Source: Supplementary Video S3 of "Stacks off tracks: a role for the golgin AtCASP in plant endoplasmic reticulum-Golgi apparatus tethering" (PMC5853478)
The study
The authors ask whether AtCASP, a coiled-coil protein anchored in Golgi membranes, has a part in how Golgi bodies are associated with the endoplasmic reticulum (ER). They image Arabidopsis leaf epidermal cells expressing a control Golgi marker, full-length AtCASP or a version lacking the coiled-coil domains, and use a focused infrared laser (optical tweezers) to capture and move Golgi bodies.

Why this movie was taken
It is the control line, stably expressing the ER marker GFP-HDEL (green) and the Golgi marker STtmd-mRFP (magenta), with no AtCASP construct. Confocal images of a cotyledon epidermal cell during an optical trapping experiment. The trap can hold Golgi bodies but has not been able to hold ER membranes directly. For trapping on the confocal set-up, leaves were treated with latrunculin B to stop actin-based Golgi movement. Single panel; 29 frames over 15.24 s, about 0.5 s apart; the printed clock reads seconds and hundredths. Scale bar 2 µm.

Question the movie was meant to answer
When a Golgi body is moved with the trap in a control cell, how do the Golgi body and the nearby ER behave relative to each other?

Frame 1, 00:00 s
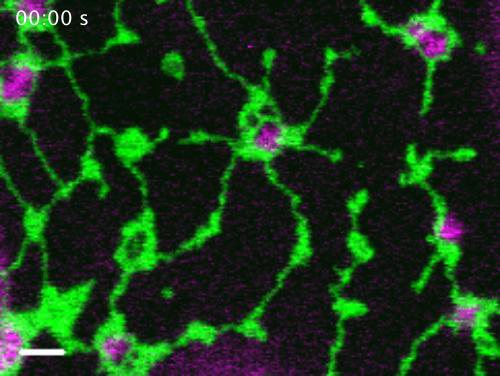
This is the thin cortical cytoplasm of a cotyledon epidermal cell, where the ER spreads as a network of tubules and small flat cisternae and the Golgi is dispersed as many separate stacks. GFP-HDEL, retained in the ER lumen, fills the network, while STtmd-mRFP, held in Golgi membranes by a sialyltransferase transmembrane domain, marks the stacks. In plant cells, Golgi bodies normally travel along with the ER, driven by actin and myosin, and exchange cargo with it at ER exit sites. Latrunculin B has removed the actin-driven movement, so the trap can test what remains: if a physical tether joins the two organelles, a displaced Golgi body should pull ER with it; if they are merely neighbours, it should come away alone.

At the start, every clearly resolved Golgi body lies against ER. Most are nested in cisternae where tubules meet, and one, in the close-up, sits on the flank of a tubule between two expanded patches. Several tubules end freely, and many carry swellings, probably reflecting the loss of actin, though a tubule leaving the focal plane would also look like a free end. Contact alone cannot prove attachment at this resolution, and one frame does not show whether a stack is already trapped.

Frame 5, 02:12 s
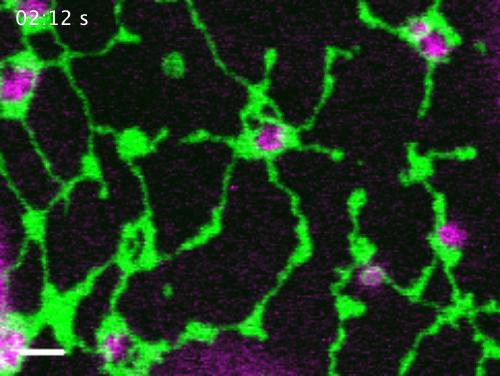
One Golgi body is now clearly in the trap, and it is taking ER with it. The stack leaves its cisterna and travels about 4–5 µm in roughly 2 s, while other Golgi bodies hardly move. With actin-driven movement blocked, the laser is the likely source of force. GFP-HDEL stays around and behind the stack, and a thin tubule now links it to the network. Since the trap cannot hold ER directly, this favours a physical tether that transmits the pull to ER membrane, which flows and stretches into a tubule. The original cisterna thins into narrow branches, perhaps because it supplies that membrane.

On the way, the stack passes the free end of a neighbouring tubule, and the trailing ER stays joined there as a new three-way junction, suggesting membrane fusion. The Golgi body now touches the next ER strand, though attachment is untested.

Far from the trap, a tubule also bridges two cisternae, so some ER remodelling continues without a moving Golgi body.

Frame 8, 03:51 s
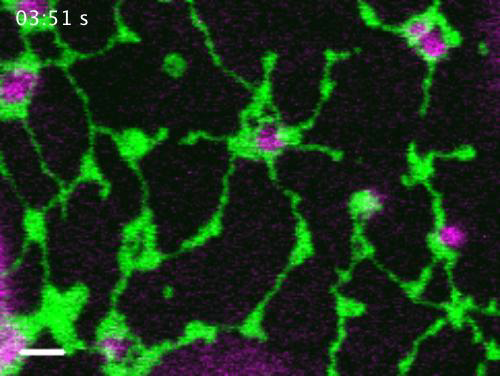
The trapped Golgi body has been drawn onto the neighbouring ER strand and along it to its free end, about 3 µm in some 1.5 s, while the untrapped stacks stay put. It is never clear of GFP-HDEL: it first overlaps the patch on the strand, then stretches that patch forward, and finally sits at an enlarged ER tip. The ER it towed in does not follow as one long tether. The trailing tubule now meets the strand partway along, at a three-way junction left behind the stack.

The simplest reading is that pulling the Golgi body brought two ER membranes together and they fused, in plants typically the work of the GTPase RHD3 (PMC3866526), though overlap without fusion would look similar here. Contact alone is not enough: the distant bridge between two cisternae, seen in the previous interval, has already let go, and its tubule has shrunk back to a stub. Because the towed tubule's junction persists, it is more than a touch.

The patch on the strand has narrowed around a small gap while the tip has swollen, so membrane was probably drawn forward with the stack. Because the strand's end was already here, only pulling beyond it will test whether this ER is also attached.

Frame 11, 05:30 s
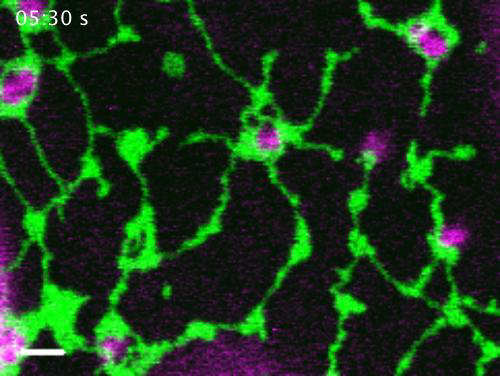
The Golgi body has now pulled the ER beyond the strand's old free end, which answers the question left open earlier: this ER is following the stack too. The stack advances about 2.5 µm in under 2 s, slowing toward the end, while untrapped stacks and nearby free ER tips stay almost still.

The swollen tip first elongates behind the stack, then divides into a bulge left near the old tip and a small GFP-HDEL patch against the stack's trailing side, joined by a thin new tubule. A small attached area of membrane probably carries the pull, drawing a narrow tubule from the tip while most of its luminal content stays in the bulge. Growth on demand, following the stack, fits a tether better than spontaneous ER extension.

The three-way junction stays in place, consistent with stable fusion. The stack looks dimmer and more diffuse, perhaps because it is leaving focus, so the contact itself is unresolved.

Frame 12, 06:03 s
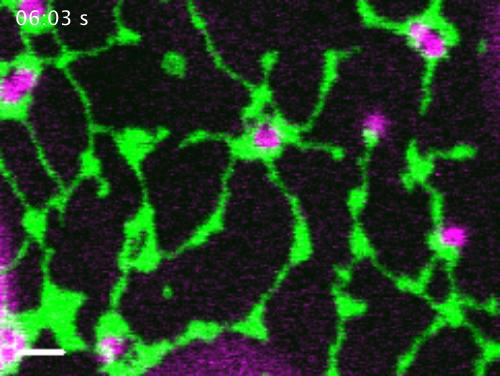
The Golgi body keeps drawing out ER: the stack moves about 1 µm farther in under a second, and the GFP-HDEL patch on its trailing side travels almost exactly as far. The tubule behind it lengthens by a similar amount, while the bulge left near the old tip and the three-way junction hold their positions. The pull is therefore stretching new tubule between a moving attachment and a nearly fixed network, rather than dragging the whole strand.

The patch-to-stack contact, unclear before, is now better resolved: the patch stays pressed against the stack's rear edge, with some overlap. That the same small area keeps pace suggests a localized tether strong enough to bear the load of tubule extension, though its molecules cannot be seen. The bulge does not visibly shrink. A thin tubule needs little membrane per micrometre, so lipid probably flows in from the connected ER without visibly depleting it. Untrapped stacks and nearby free tips remain in place.

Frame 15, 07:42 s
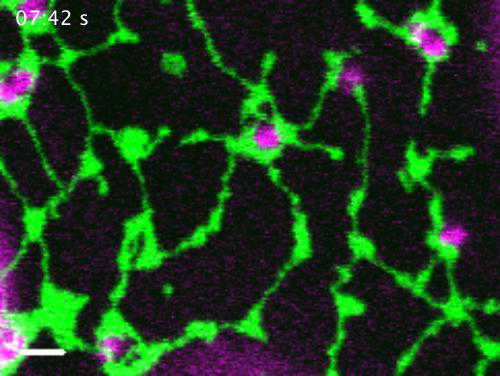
The Golgi body pauses briefly, then pulls its ER tubule out again and swings it sideways onto another ER strand. It moves about 2 µm onward and 1 µm sideways, most of the sideways shift in the last step, and the tubule behind it nearly doubles in length, from about 2.7 to 5 µm, without breaking. Attachment at the stack's trailing edge therefore survives a change in pulling direction, further evidence for a tether rather than chance contact.

The GFP-HDEL patch there tapers into the tubule, perhaps because its membrane and lumen are being drawn into it, while the bulge at the base stays in place and loses about a quarter of its area, so it is probably beginning to feed the tubule as well. After the turn the tubule bows instead of running straight to the stack, so its middle probably lags through drag or contacts in the cytoplasm. One possible contact is visible: a small side nub on the tubule sits where a stationary GFP-HDEL punctum lay before the stack passed, and it has not moved.

The stack now touches the neighbouring strand near its free end. It still lies between that strand and the towed tubule, with no clear GFP-HDEL bridge, so fusion cannot be claimed. The untrapped stacks stay put.

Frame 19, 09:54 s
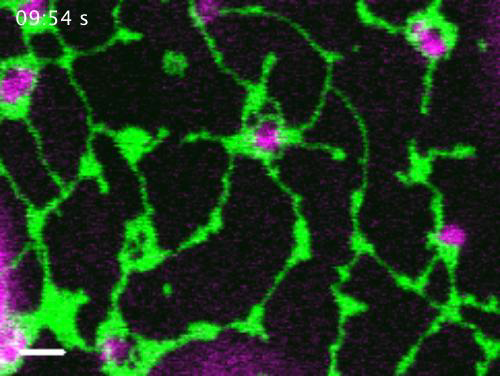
The towed ER has now joined the neighbouring strand, supplying the evidence for fusion that was missing earlier. The trapped Golgi body crosses the strand's free end, overlapping its GFP-HDEL, then runs on about 5–6 µm to the next ER tubule, speeding up in the second half. It draws out a long, curved new tubule from that end, while the tubule it previously towed stays behind, connected to the strand in a three-way junction.

That junction then slides more than 1 µm down the strand, away from the old tip, and its tubule bows little more. Zippering, as tension shortens the total tubule length, would explain this, and sliding junctions are known from other ER networks. Adhesion without luminal fusion remains possible.

The strand's swollen end shrinks to a small corner, so its membrane and lumen probably fed the new tubule. The tether thus bears another long pull and change of direction, while untrapped stacks stay put. Attachment to the newly touched tubule is untested.

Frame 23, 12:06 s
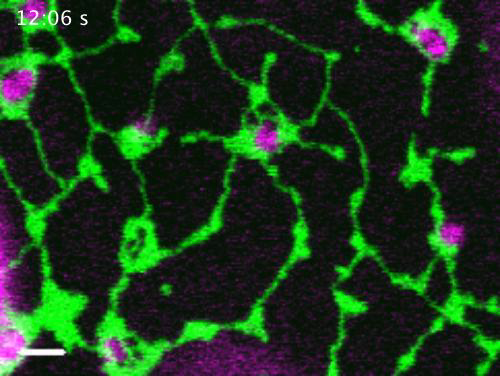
The trapped Golgi body has left the tubule it touched last time and draws a new ER tubule away from it, so this contact also yields a pulled strand. The towed ER joins there, and the long arc behind it flattens, as if stored slack were taken up. The arc stays linked to the crossing by a thin neck beside a swelling. The older junction near the arc's base slides about 0.6 µm farther while the tubules on either side of it shorten, which fits continued zippering under tension.

The stack travels about 6–7 µm in 2 s, fastest at first, skirting an isolated GFP-HDEL patch. That patch stays put and becomes a bend in the path, with thin tubules leading in from the crossing and out to the stack. It probably fused or adhered to the towed ER and is anchored, perhaps to the plasma membrane; a hidden connection below focus is possible.

The contact itself is least certain here. Midway, the visible ER ends only at the rim of the dim, diffuse stack, about 0.7 µm from its centre, with no patch overlapping it, probably because both are out of focus. The tubule nevertheless keeps lengthening toward the stack, so ER still follows. The stack now overlaps a stationary cisterna, with attachment untested. Untrapped stacks barely move.

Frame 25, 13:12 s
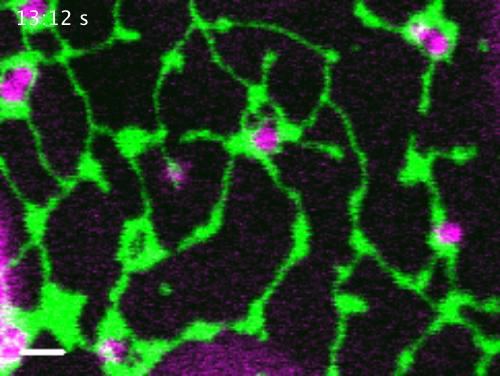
The trapped Golgi body pulls clear of the cisterna it overlapped, its ER patch still in place, so the tether survives another turn. The stack first moves about 1.2 µm to the cisterna's free arm, then about 1.5 µm into open cytoplasm, in roughly 1 s overall. GFP-HDEL remains over the stack, and a thin tubule now runs back to the arm's tip.

The ER towed earlier also ends at that tip, making a new junction that stays behind. The stack's overlap with the cisterna body left no lasting junction there, so either the towed ER did not fuse on first contact or the join slid to the tip. Fusion is likely, but a tubule merely catching on the arm would look similar. The cisterna barely moves, so only narrow tubule is drawn out.

The isolated patch still anchors the path, and its GFP-HDEL signal has jumped within about a second of the towed tubule reaching it, by more than the whole field brightens. The simplest explanation is that luminal GFP-HDEL flows in from the network, so the patch has probably gained continuity by fusion; being lifted into focus by the tubule could also brighten it. Untrapped stacks stay beside their ER.

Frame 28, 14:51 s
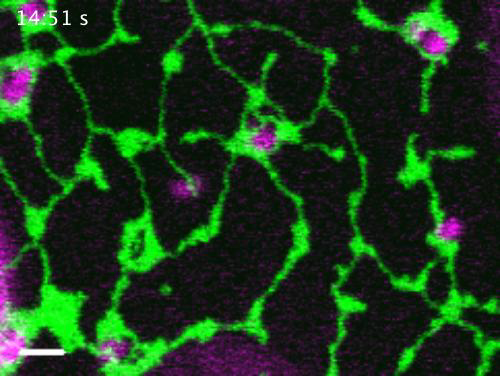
The trapped Golgi body draws its ER tubule about 1 µm farther into open cytoplasm, nearly all in the first half-second, then stops advancing. The stack next shifts sideways and slightly back, about 0.3 µm, so that by the end the tubule tip lies against one edge rather than across its middle. The tip draws back with it and the tubule shortens by a similar amount, so ER follows the stack in reverse as well. The change from overlap to edge contact suggests that the link is local and lets the stack pivot or swing around it, although the blurred, probably out-of-focus stack hides the contact.

The GFP-HDEL patch narrows into the tubule's end, as expected if its membrane feeds elongation. Upstream, the bowed tubule between the anchored patch and the cisterna's arm straightens during the advance. This suggests that tension passes through the new junction, favouring fusion or firm adhesion there. The straightening frees only about 0.3 µm, too little for the extension, so extra membrane probably flows in. The small shortening afterwards fits a tubule under tension that takes up slack once the pull eases, while the tether presumably keeps it from withdrawing fully. Untrapped stacks remain with their ER.

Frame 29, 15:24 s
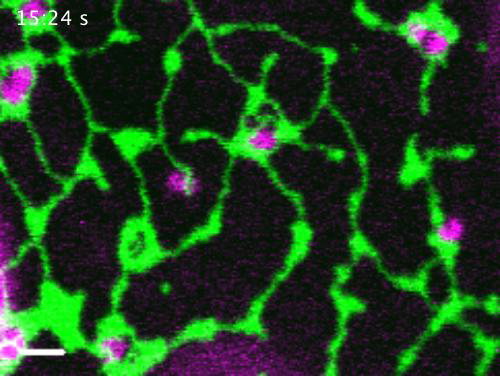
The trapped Golgi body stays joined to its towed ER to the end. Over this last half-second, it shifts only about 0.4 µm, partly back toward the cisterna's arm. The GFP-HDEL patch remains pressed against its flank, and the tubule bends slightly near its tip, as if some tension had been released, but neither detaches nor withdraws into the network. The STtmd-mRFP signal is also more compact, so the stack is probably closer to focus and the side-on contact is easier to see. Half a second is too short to rule out slower retraction.

The junctions left along the route and the untrapped stacks stay in place. In this control cell, then, moving one Golgi body repeatedly extended and remodelled ER, which favours a physical tether that withstands pulling and turning without actin-driven movement. The movie cannot identify the tether's molecules; whether AtCASP contributes needs the comparison lines.

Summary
In this leaf epidermal cell, Golgi stacks sit against a cortical ER network. Latrunculin B has blocked actin-driven transport, so the trap probably supplies the force. By clock 02:12 one stack has left its home cisterna, trailing a thin ER tubule. It reaches the free end of a neighbouring strand by 03:51 and pulls ER beyond it by 05:30, with a small GFP-HDEL patch at its trailing side. The tubule survives a sideways turn (07:42). The stack then crosses another strand, draws out a long arc (09:54), tows ER past an isolated patch (12:06) and onto a cisterna's arm, and pulls clear into open cytoplasm (13:12). At 15:24 it is still joined to ER, after a path of about 33 µm. Local attachment probably transmits the pull, membrane flows in to lengthen the tubule, and most contacts with other ER leave lasting junctions. Untrapped stacks move less than about 0.3 µm.

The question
The movie answers clearly for this stack: when the Golgi body moves, nearby ER follows and remodels. Because the trap has not been able to hold ER directly, this favours a physical attachment independent of actin-driven movement, as earlier trapping work also found (PMC5853868). The best evidence is at 05:30–07:42, where new tubule extends beyond a formerly free end and survives a turn, and at 13:12–15:24, where the tubule lengthens and slightly shortens with the stack in open cytoplasm. The contact is weakest at 11:00–11:33, when visible ER ends at the rim of a dim stack, but no lasting separation appears. By contrast, in companion movies of AtCASP lacking its coiled coils, trapped stacks can be seen clear of ER. One stack cannot show how general this is. Tether strength and molecules remain unanswered, a direct membrane continuity is not excluded, and any role of AtCASP rests on those other lines.

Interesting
First, towed ER forms junctions at most places where it meets other ER, though not on the cisterna body it overlapped at 12:06, and one slides about 1.7 µm along its strand (08:48–12:06). As it slides, the two tubules it joins shorten and their shared stem lengthens, so fusion followed by zippering under tension is likely, though adhesion is possible. Contact alone does not suffice: a bridge between two distant cisternae at 02:12 lets go within about half a second. Photoactivating a luminal marker on one side would test continuity; rhd3 mutants would test the fusion machinery.

Second, the isolated ER patch stays put and holds a bend in the towed tubule, and between 12:06 and 12:39 it becomes brighter, by about 40% when frames of equal overall brightness are compared. It may be anchored to the plasma membrane and have gained luminal continuity, but a local focus change could also brighten it. I am moderately sure of both. Z-stacks, a contact-site marker such as NET3C or VAP27, and photobleaching would help.

Third, the home cisterna becomes thinner and more branched as soon as the stack leaves (01:06–02:12), and its sheet-like area is still about half the starting value near 11:00. Golgi attachment might help maintain cisternal shape, or the towed tubule might simply have drained membrane. This is speculative; comparing cisternal area after tethered and detached removals would separate these.

